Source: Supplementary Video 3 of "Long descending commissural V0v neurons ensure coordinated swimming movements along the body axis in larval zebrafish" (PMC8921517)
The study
The authors use a two-photon laser to destroy chosen V0v neurons (excitatory spinal neurons) in zebrafish larvae, then film spontaneous swimming at high speed. The main target is MCoD neurons, a ventral, far-lateral V0v subclass with long descending axons that cross the midline. They measure head yaw, body shape and other swim parameters, and record motor nerve activity in separate experiments.

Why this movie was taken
It is the control ablation. In a Tg[evx2-hs:GFP] larva, dorsally located GFP-positive V0v neurons at muscle segments 5–17 were ablated instead of MCoD neurons, in the same number and manner. Ablation was at 4 days post fertilization and filming at 5 days. One spontaneous swim bout is seen from the dorsal side, in a single greyscale panel; no fluorescence is shown. Images were captured at 1000 frames per second; the playback interval of this file is not stated. No clock or scale bar is seen in the frames supplied.

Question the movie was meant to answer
How do the head, trunk and tail move during a spontaneous swim bout after dorsal V0v neurons are ablated?

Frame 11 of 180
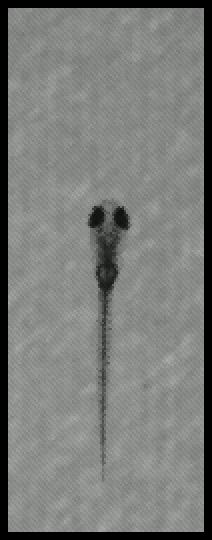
A five-day-old zebrafish larva swims in short bouts separated by rest. Descending commands from the midbrain and hindbrain switch on spinal circuits, where excitatory interneurons drive motor neurons and inhibitory neurons that cross the midline keep the two sides alternating. Because activation is delayed from head to tail, muscle contraction travels down the myotomes as a bending wave that pushes the body forward, while the head is free to yaw in reaction. V0v neurons are among the excitatory cells. In other larval work, the ventral-lateral MCoD subclass is most active in slow swimming, and its long crossed axons could carry drive to the opposite side of the caudal cord. Here those cells were left untargeted and dorsal V0v neurons were destroyed instead, so the bout tests whether losing V0v neurons of another position, or laser damage itself, alters head and tail coordination.

The larva now shows no bend on either side: head, swim bladder and tail lie nearly on one line out to the thin tail tip, so there is no sign of one-sided or travelling contraction. It is probably at rest before the bout, though one frame cannot prove stillness. The ablated cells are not visible; pigmented eyes and body tissues give the contrast.

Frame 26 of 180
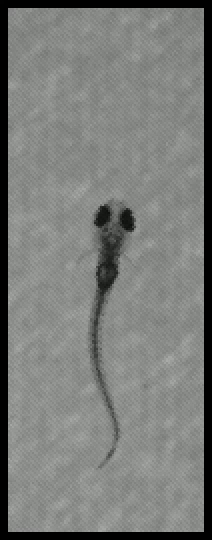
The spinal cord has started a bout, and the first contraction is probably on the larva's right side in the rostral trunk. The body stayed straight until about frame 16, which supports the earlier reading of rest. Then the trunk behind the swim bladder became concave to the right, and the head yawed about six degrees to the same side. As the mid-tail swung right, the thin tip lagged, leaving an opposite curve caudally and an S-shaped body. That caudal curve grew almost together with the rostral one, so it may be largely water drag on a flexible tail rather than left-side contraction; muscle activity is not visible here.

Both pectoral fins swung out together from the flanks, starting at or just before the first trunk bend, so fin motor pools are active with the axial ones from the outset. In other larval work, steady slow swimming instead moves the two fins alternately (PMC3281131), so this joint opening may belong to the start of the bout. The snout has barely advanced, so little net thrust has built up. Losing dorsal V0v neurons has not prevented bout initiation, but one half-bend cannot show whether yaw is normal.

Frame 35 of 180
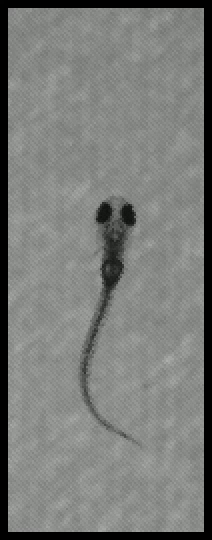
The bending wave is now travelling tailward. The right-concave bend that began behind the swim bladder has moved into the mid-tail and deepened, while the opposite curve near the tip was pushed caudally and vanished as the tip swept right. This fits right-side myotomes being recruited in sequence by the spinal cord, with the thin tip following late because of water drag, though passive mechanics could carry part of the wave.

The rostral trunk is meanwhile turning concave to the left around the swim bladder. The head reached about nine degrees to the right near frame 28 and has since swung back to about four. Left-side motor pools have probably begun the next half-cycle while right-side contraction continues caudally, so alternation and head-to-tail delay are both operating without the targeted dorsal V0v neurons. The snout has edged forward, a first sign of thrust. The fins have separated in phase: the right one swung back against its flank by about frame 32, while the left one, opposite the trunk bend, is still angled out and only starting back. Whether the head overshoots to the left is still unknown.

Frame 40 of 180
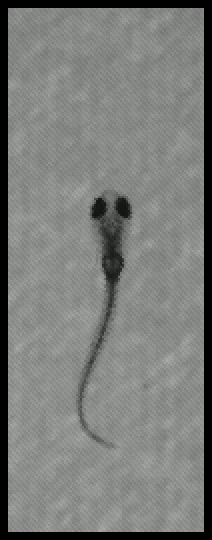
The left-side half-cycle is now spreading down the trunk while the right-side bend runs out toward the tail. The left-concave curve that began around the swim bladder has moved back into the rostral trunk, and the right-concave bend has shifted caudally into a shorter, tighter hook. Left myotomes are probably being recruited in sequence behind the fading right-side contraction, as expected if crossed inhibition and head-to-tail delay are intact. The tip has started back to the left while the hook still curves right, so drag and elastic recoil probably contribute there.

The head has rotated smoothly through the midline to a slight leftward yaw, so it does overshoot, but only a little so far. The snout keeps advancing, showing that the wave is producing thrust. The left pectoral fin swept back over these frames and now lies almost against the flank, as the trunk beside it turns concave to its own side; fin and trunk motor pools thus appear to be timed to each other.

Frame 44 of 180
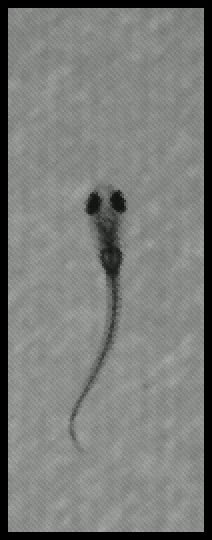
The left-side half-cycle now dominates the trunk. The left-concave bend has deepened behind the swim bladder and spread into the mid-trunk, while the earlier right-concave hook has run into the last part of the tail and is shrinking. Left myotomes are probably contracting progressively farther back as the right side relaxes, so head-to-tail delay persists without the targeted dorsal V0v neurons.

The tip is sweeping left quickly, still trailing the tail ahead of it; drag and recoil could account for much of that final hook.

The head continues its smooth leftward yaw, now five to six degrees to the left, so the overshoot is larger than the slight one noted before. Head and swim bladder turn as one stiff block, and the bending is behind them, so this yaw is the front of the body being swung by the deepening rostral bend and by recoil. The bend moves tailward much faster than the snout advances, the slip that lets a swimming body push water backward. Whether this yaw is unusually large needs comparison with intact larvae.

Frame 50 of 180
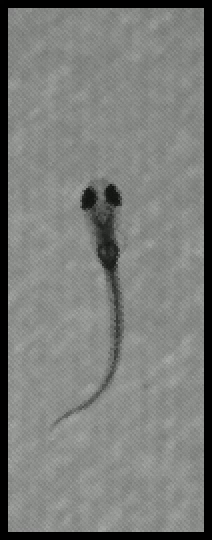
The left-side half-cycle has now passed into the caudal body. The strongest left-concave bend has moved from the mid-trunk into the mid-tail and tightened, while the trunk farther forward is straightening. This suggests that rostral left myotomes are relaxing as caudal ones take over, although the tail is thinner and more flexible, so similar contraction would bend it more sharply there. The old right-concave hook has shrunk to a faint curve near the tip, which swept left and forward last, driven by the tail ahead of it and slowed by drag.

The head's leftward yaw has grown by two to three degrees to about eight and has stopped increasing, so it is probably at its turning point as the bend leaves the rostral trunk. The right pectoral fin has lifted again as a faint arc beside its flank since about frame 46, while the left stays folded. The fin opposite the trunk bend is thus the one that opens, the alternating pattern described for slow larval swimming (PMC3281131).

Coordinated propagation along the caudal cord persists without the targeted dorsal V0v neurons; a new right-side bend behind the swim bladder is not yet clear.

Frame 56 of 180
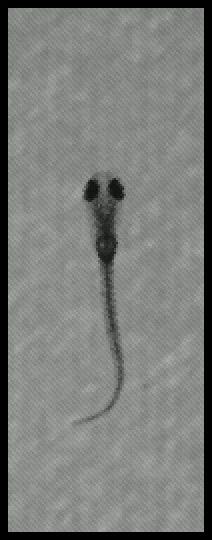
The right side has probably begun its second half-cycle. The rostral trunk behind the swim bladder has straightened and become gently concave to the right, the new bend missing in my last note. Meanwhile the left-concave bend has run into the caudal tail and tightened into a hook, which thin, flexible tissue would exaggerate. The earlier terminal curve is gone, and the tip, after reaching its leftmost point, has begun swinging back right.

The head's leftward yaw peaked around frame 50 and has steadily unwound to two or three degrees as the trunk bend reversed, again tying head and rostral bending together. The right pectoral fin stood widest off its flank around frames 51–54 and is now trailing back toward it, so it closes as the trunk turns concave to its own side.

About 30–40 frames separate the two right-side onsets; if each frame is 1 ms, this fits slow larval swimming, roughly 25–33 Hz. The snout is advancing steadily, so rhythm, alternation and thrust persist without the targeted dorsal V0v neurons.

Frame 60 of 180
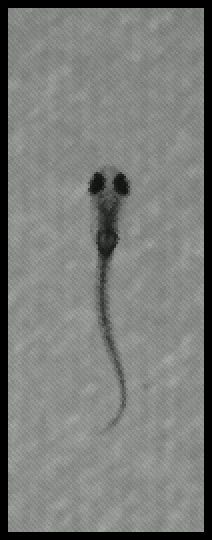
The right-side half-cycle is now established in the rostral trunk while the left-side bend runs out through the tail. The gentle right-concave curve behind the swim bladder has deepened and spread into the mid-trunk, probably as right myotomes are recruited in sequence. The left-concave hook has moved caudally and begun to open, and the tip sweeps right, trailing the tail ahead of it as drag would predict. The body is S-shaped again, but unlike at the start, its caudal curve can be traced back to an earlier bend in the rostral trunk. It is therefore a travelling wave, not just passive lag.

The head has turned smoothly through the midline to a slight rightward yaw, about five degrees in four frames, again in step with the rostral bend. The snout keeps advancing. Alternation has thus carried into a second cycle without the targeted dorsal V0v neurons; the peak of this rightward yaw is still to come or not yet identifiable.

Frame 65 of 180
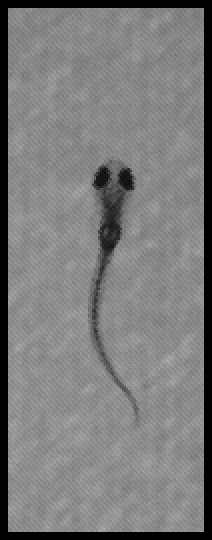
The right-side half-cycle is now spreading through the trunk and into the mid-tail, and the left-side bend has nearly run off the caudal end. The right-concave bend has deepened steadily and its apex has shifted tailward, so right myotomes are probably still being recruited in sequence. The left-concave hook has opened to a slight curve near the tip. That tip has swept right at a nearly even pace, moving several times farther than the snout advanced. Water drag and the swinging tail ahead could produce this last curve without continued left-side contraction.

The head has yawed only another two degrees or so to the right over five frames, slower than before, so it is probably at its turning point even as the trunk bend grows. The left pectoral fin has lifted off its flank as a faint arc while the right one lies folded, so the fins have exchanged roles along with the trunk. The snout still moves forward, so the second cycle is producing thrust without the targeted dorsal V0v neurons. No new left-side bend is clear behind the swim bladder, so the next alternation has yet to show.

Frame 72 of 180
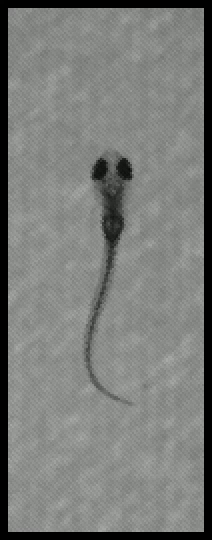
The left side has probably begun its second half-cycle, the alternation still missing at frame 65. The rostral trunk behind the swim bladder has gone from right-concave to gently left-concave, while the right-concave bend has run from the mid-trunk into the caudal tail and tightened into a hook. Left motor pools are presumably recruited rostrally while right-side activity finishes farther back, with tail flexibility sharpening the hook.

The old left-sided curve at the tip disappeared by about frame 69. The tip reached its rightmost point around then and has since started back left, late as before.

The head's rightward yaw peaked near frame 65 at about four degrees and has unwound to straight or barely leftward, again in step with the rostral trunk. The left pectoral fin swung widest around frames 69–72, opposite the right-side bend, and is starting back. Left-sided rostral onsets are about 35 frames apart, close to the right-side interval, so the rhythm stays regular. The snout keeps advancing more slowly than the wave travels tailward. Two cycles of alternation therefore persist without the targeted dorsal V0v neurons.

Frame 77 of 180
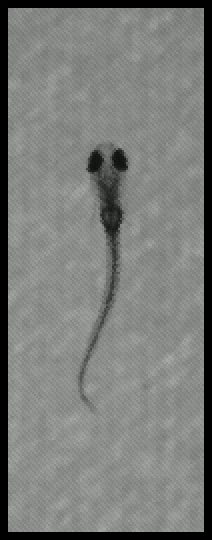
The second left-side half-cycle is now established in the trunk, while the right-side bend runs out at the tail. The left-concave curve behind the swim bladder has deepened and extended into the mid-trunk, probably as left myotomes are recruited progressively farther back. The right-concave hook has moved into the last part of the tail and shortened. The tip has swept left quickly, and because it is thin and pulled by the tail ahead of it, this final hook need not reflect continuing right-side contraction.

The head has passed smoothly from barely leftward to about four or five degrees left of the body axis, again as the rostral bend deepens. This closely resembles the posture around frames 40–44, about 35 frames earlier, so the spinal rhythm is repeating in both phase and body shape. The left pectoral fin has swept back almost to its flank, as it did then. The hook travels along the tail two to three times as far as the snout advances, so thrust continues with slip. Rhythmic coordination thus persists without the targeted dorsal V0v neurons; the peak of this second leftward yaw is not yet identifiable.

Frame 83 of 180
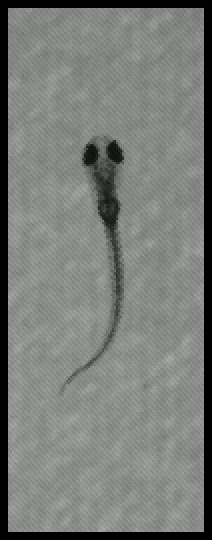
The second left-side half-cycle has moved from the trunk into the caudal body. The left-concave bend's apex has travelled into the mid-tail and tightened, while the trunk just behind the swim bladder is straightening, probably as rostral left myotomes relax and caudal ones take over. The old right-sided hook has opened to a slight curve near the tip. The tip swept left and forward steadily over these frames, as drag and the swinging tail ahead would predict.

The head's leftward yaw has grown by about two degrees, to six, and is slowing, so it is probably near its peak, before any clear new right-sided bend. Head, trunk and tail nearly repeat the posture of frame 50, about 33 frames later, so the caudal cord is keeping phase with the rostral cord. The left pectoral fin has folded. The right one, which stood off its flank at the matching phase near frame 50, shows at most a faint fringe this time, so fin drive on that side may be weaker while the axial rhythm is not. The snout still advances, and rhythm and coordination show no obvious decline without the targeted dorsal V0v neurons, though one bout cannot rule out subtle changes.

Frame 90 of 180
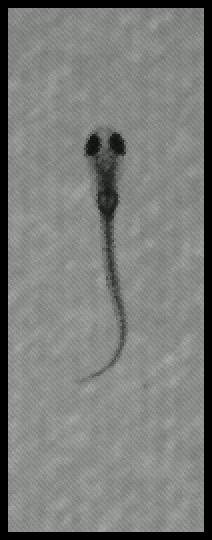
The right side has probably begun its third half-cycle. The trunk behind the swim bladder has straightened and become gently concave to the right, while the left-concave bend has run into the caudal tail and tightened into a hook. Left myotomes are probably finishing caudally as right motor pools start rostrally, and the thin tail exaggerates the hook. The slight terminal curve faded by about frame 88. The tip reached its leftmost point around frames 84–85 and has since swung right, trailing as before.

The head's leftward yaw peaked near frame 83 and has since unwound by roughly half, to a few degrees, again with the rostral bend. This reversal comes about 34 frames after the matching one near frame 56, so the cycle length is holding. The snout has advanced a few percent of body length in seven frames. Rhythm, alternation and thrust therefore enter a third cycle without the targeted dorsal V0v neurons, though surviving V0v cells could contribute.

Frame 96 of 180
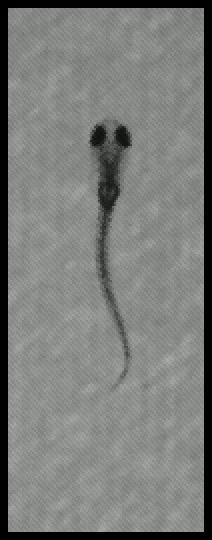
The third right-side half-cycle is now established in the trunk while the left-side bend runs out through the tail. The right-concave curve behind the swim bladder has deepened and spread into the mid-trunk, probably as right myotomes are recruited in sequence. The left-concave hook has moved caudally and shortened, and the tip has swept right about four to five times as far as the snout advanced. Drag and elastic recoil could complete that sweep without continued left-side contraction.

The head has turned smoothly from a few degrees left to about two degrees right. It and the tail tip swing right as the mid-trunk swings left, so opposing sideways forces probably partly cancel, which would limit yaw. Such balance needs a well-timed caudal bend, and here that timing persists without the targeted dorsal V0v neurons.

The left pectoral fin has begun to bow out from its flank since about frame 91, again on the side opposite the trunk bend. The posture resembles frame 60, about 36 frames earlier, so the rhythm has not clearly slowed. The rightward yaw peak is not yet identifiable.

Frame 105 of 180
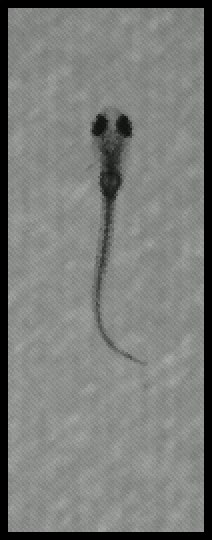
The third right-side half-cycle has moved into the caudal body while the left side probably begins its own. The right-concave bend has travelled from mid-trunk into the tail and tightened, and the rostral trunk has straightened, with a hint of left concavity, suggesting that rostral right myotomes are relaxing. The old left-sided terminal curve faded by about frame 104. The tip swept right quickly until about frame 103, and has since moved mainly forward, so it is near its turning point.

The head's rightward yaw stayed small, peaking at under three degrees around frames 99–102 before easing slightly. This posture falls about 35 frames after the similar one near frame 70, so rhythm and head-to-tail delay persist without the targeted dorsal V0v neurons, and the snout still advances.

The left pectoral fin has swung fully out from the flank, completing the opening that began before frame 96, and now shows as a thin oblique line. It opened at the matching phase near frame 70 too, opposite the right-side bend, so this is probably rhythmic fin motor activity coupled to the axial cycle rather than a sign that axial drive is waning.

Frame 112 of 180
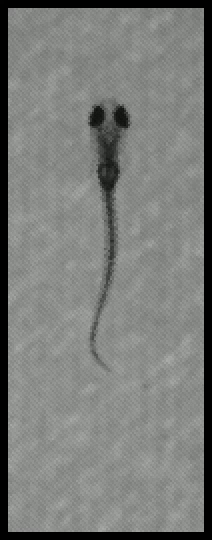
The third left-side half-cycle is now established in the trunk, but weakly at its rostral end. The left-concave bend has nearly its usual depth in the mid-trunk, while just behind the swim bladder it reached only about half the angle of the two earlier left bends and is already straightening. Left myotomes are probably still recruited in sequence, with less drive or an earlier end rostrally. The right-concave bend has run into the caudal tail and shortened to a small hook. The tip has swept left about four times as far as the snout advanced, and drag and recoil could account for much of that final curve.

From the mid-trunk back, the body resembles frame 77, 35 frames earlier, so rhythm and head-to-tail delay persist without the targeted dorsal V0v neurons. The head, however, has stayed nearly straight instead of swinging 4–5 degrees left as it did then. The shallower rostral bend fits this, though better-balanced sideways forces could contribute.

The left pectoral fin stayed out until about frame 108 and then swept back toward the flank as the trunk turned concave to its side, as in the earlier cycles. The right fin shows only a faint fringe.

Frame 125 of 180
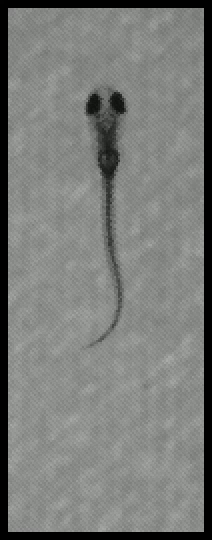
The third left-side half-cycle has run into the caudal tail while rostral left myotomes are probably relaxing. The left-concave bend has moved from the mid-trunk into the tail, leaving the rostral trunk almost straight with a faint right concavity, so a fourth right-side half-cycle may be starting weakly. The old right-concave hook opened by about frame 121. The tip swept left quickly until about frame 119, then moved mainly forward and has begun edging back right, about 35 frames after the previous left extreme, so the caudal rhythm holds without the targeted dorsal V0v neurons.

The head has slowly yawed about three degrees left since frame 116, so the swing missing at frame 112 was delayed and reduced, not absent. At the matching tail phase near frame 90 the head was already turning back. Rostral axial drive may therefore be waning, leaving the head moved more by recoil from the sweeping tail. The intact larva filmed for the same study also lost its head swing at this stage while its tail kept beating, so this need not come from the ablation. The right pectoral fin lifted only slightly around frames 113–119, and both fins now look folded. The snout still advances about five percent of body length over this interval.

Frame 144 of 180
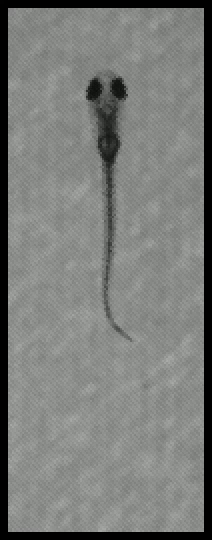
The fourth right-side half-cycle has run down the body, but weakly in the rostral trunk. The faint right concavity noted at frame 125 became a shallow mid-trunk bend that moved into the tail and tightened, probably as right myotomes were recruited in sequence, with flexible caudal tissue exaggerating the final hook. The old left-sided curve had run off the tip by about frame 138. The tip swept right until about frame 141, then mainly moved forward, roughly 35–40 frames after its last right extreme, so the caudal rhythm still holds or is only slightly slower.

The head stayed about two degrees left instead of swinging right as in earlier cycles. Snout advance also slowed, from about three to two percent of body length per ten frames. With the rostral trunk now nearly straight and no clear new left bend, descending or spinal drive is probably waning and the bout may be ending. Head–tail coordination nevertheless remains orderly without the targeted dorsal V0v neurons.

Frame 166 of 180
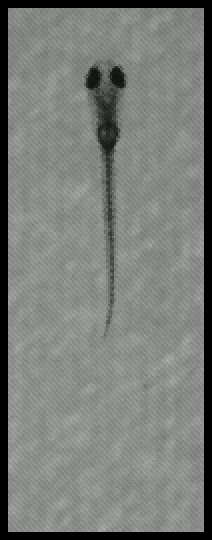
The larva is probably ending the bout, passing from driven undulation into a glide. The right-concave hook ran off the tail and opened by about frame 159, while only a shallow left-concave curve formed, chiefly in the mid-to-caudal tail, with the rostral trunk nearly straight. The tip swept left quickly at first, then slowed and almost stopped around frames 162–166, far short of its earlier left extremes. A weak last left-side contraction could explain this, but so could elastic recoil damped by water; the curve alone cannot separate them.

The last left extreme came about 42–45 frames earlier, against roughly 35 before, so the beat is lengthening as it shrinks. The head stays about two degrees left without swinging, and the snout still advances but slows, as expected when momentum outlasts thrust. No new right-side bend is clear, suggesting that spinal or descending drive is fading. Both sides decline without an abrupt loss of coordination after dorsal V0v ablation.

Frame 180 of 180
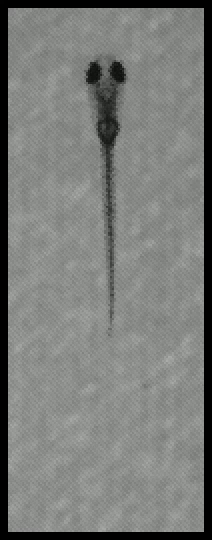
The larva is now gliding, with axial motor drive apparently over or too weak to bend the body. The shallow left-concave tail curve relaxes steadily until the tail is almost straight, its tip drifting back to the midline without swinging past it. No bend forms behind the swim bladder or travels tailward, so elastic recoil damped by water probably accounts for this straightening better than a new right-side contraction. Faint muscle activity cannot be excluded.

The snout still advances, but only about one percent of body length per ten frames, as drag uses up momentum. The head holds its slight leftward angle, nearly in line with the trunk, so the bout leaves little net turn.

After dorsal V0v ablation, the larva thus started, alternated for more than three cycles with modest yaw, and stopped in an orderly way. This argues against laser damage or loss of these neurons grossly disrupting swimming; judging subtler effects requires intact and MCoD-ablated larvae.

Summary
In a larval zebrafish, descending commands switch on spinal circuits that excite motor neurons, alternate the two sides and delay activation from head to tail. Muscle contraction therefore travels down the body as a bending wave. The larva rested until about frame 16, then bent right in the rostral trunk while both pectoral fins opened (frame 26). By frames 35–50 the left side had followed, and each bend ran tailward into a tightening hook, probably as myotomes were recruited in sequence, with drag shaping the tip. Alternation continued for over three cycles of about 35 frames, near 28 Hz if each frame is 1 ms. The head yawed smoothly with the rostral bends, at most eight or nine degrees to either side, then less after about frame 105. The pectoral fins alternated, the fin opposite the trunk bend opening, until about frame 112. Rostral bending weakened from about frame 110; by 166 the last tail beat was small and late, and by 180 the straightening larva was gliding. It advanced about half a body length with little net turn.

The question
After dorsal V0v ablation, the head yaws modestly and smoothly from side to side, the trunk alternates, and bends travel in order into the tail. Frames 26–60 show initiation and the first full cycle, 60–105 its regular repetition, and 110–180 an orderly decline. The movie clearly answers how this larva moved in this bout. By itself it cannot say whether that movement is normal. In the study's companion movies, the intact larva swam very similarly (yaw up to about eight degrees, about half a body length), whereas the MCoD-ablated larva's head swung beyond twenty degrees. With one bout per condition, and neither ablated cells nor nerve activity visible, this only suggests that loss of dorsal V0v neurons or laser damage does not by itself enlarge yaw. Subtle changes are not excluded.

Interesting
First, head yaw shrank while the tail still swept widely: at frame 112 the head was nearly straight, and the left bend just behind the swim bladder was about half its earlier angle, although the body farther back resembled frame 77. Rostral drive may fade before caudal drive, or sideways forces may balance better. The intact larva's head swing also faded before its tail beat, so this is probably how such bouts end rather than an ablation effect. Confidence: fairly high for the pattern, low for the cause. Paired rostral and caudal motor nerve recordings could test this.

Second, the first caudal curve (frame 26) formed almost together with the rostral bend, whereas later ones travelled from the trunk. Drag on a passive tail may create the first. The same early curve appears in the intact and MCoD-ablated larvae, so it does not depend on the ablation. Confidence: moderate. Muscle recordings along the body, or swimming in more viscous water, could separate the causes.

Third, both pectoral fins opened at onset, then took turns: the left stayed out to about frame 38, the right opened around 46–58, the left around 61–78 and again 91–112. Each clear later opening was opposite the trunk bend, as described for slow larval swimming (PMC3281131). The right fin barely opened after its first turn, and both stayed folded through the last beats. Fin and axial circuits are thus probably coupled, with fin drive fading before tail drive. Confidence: fairly high for the alternation, low for the side difference. Higher-resolution filming with fin and axial nerve recordings could test it.

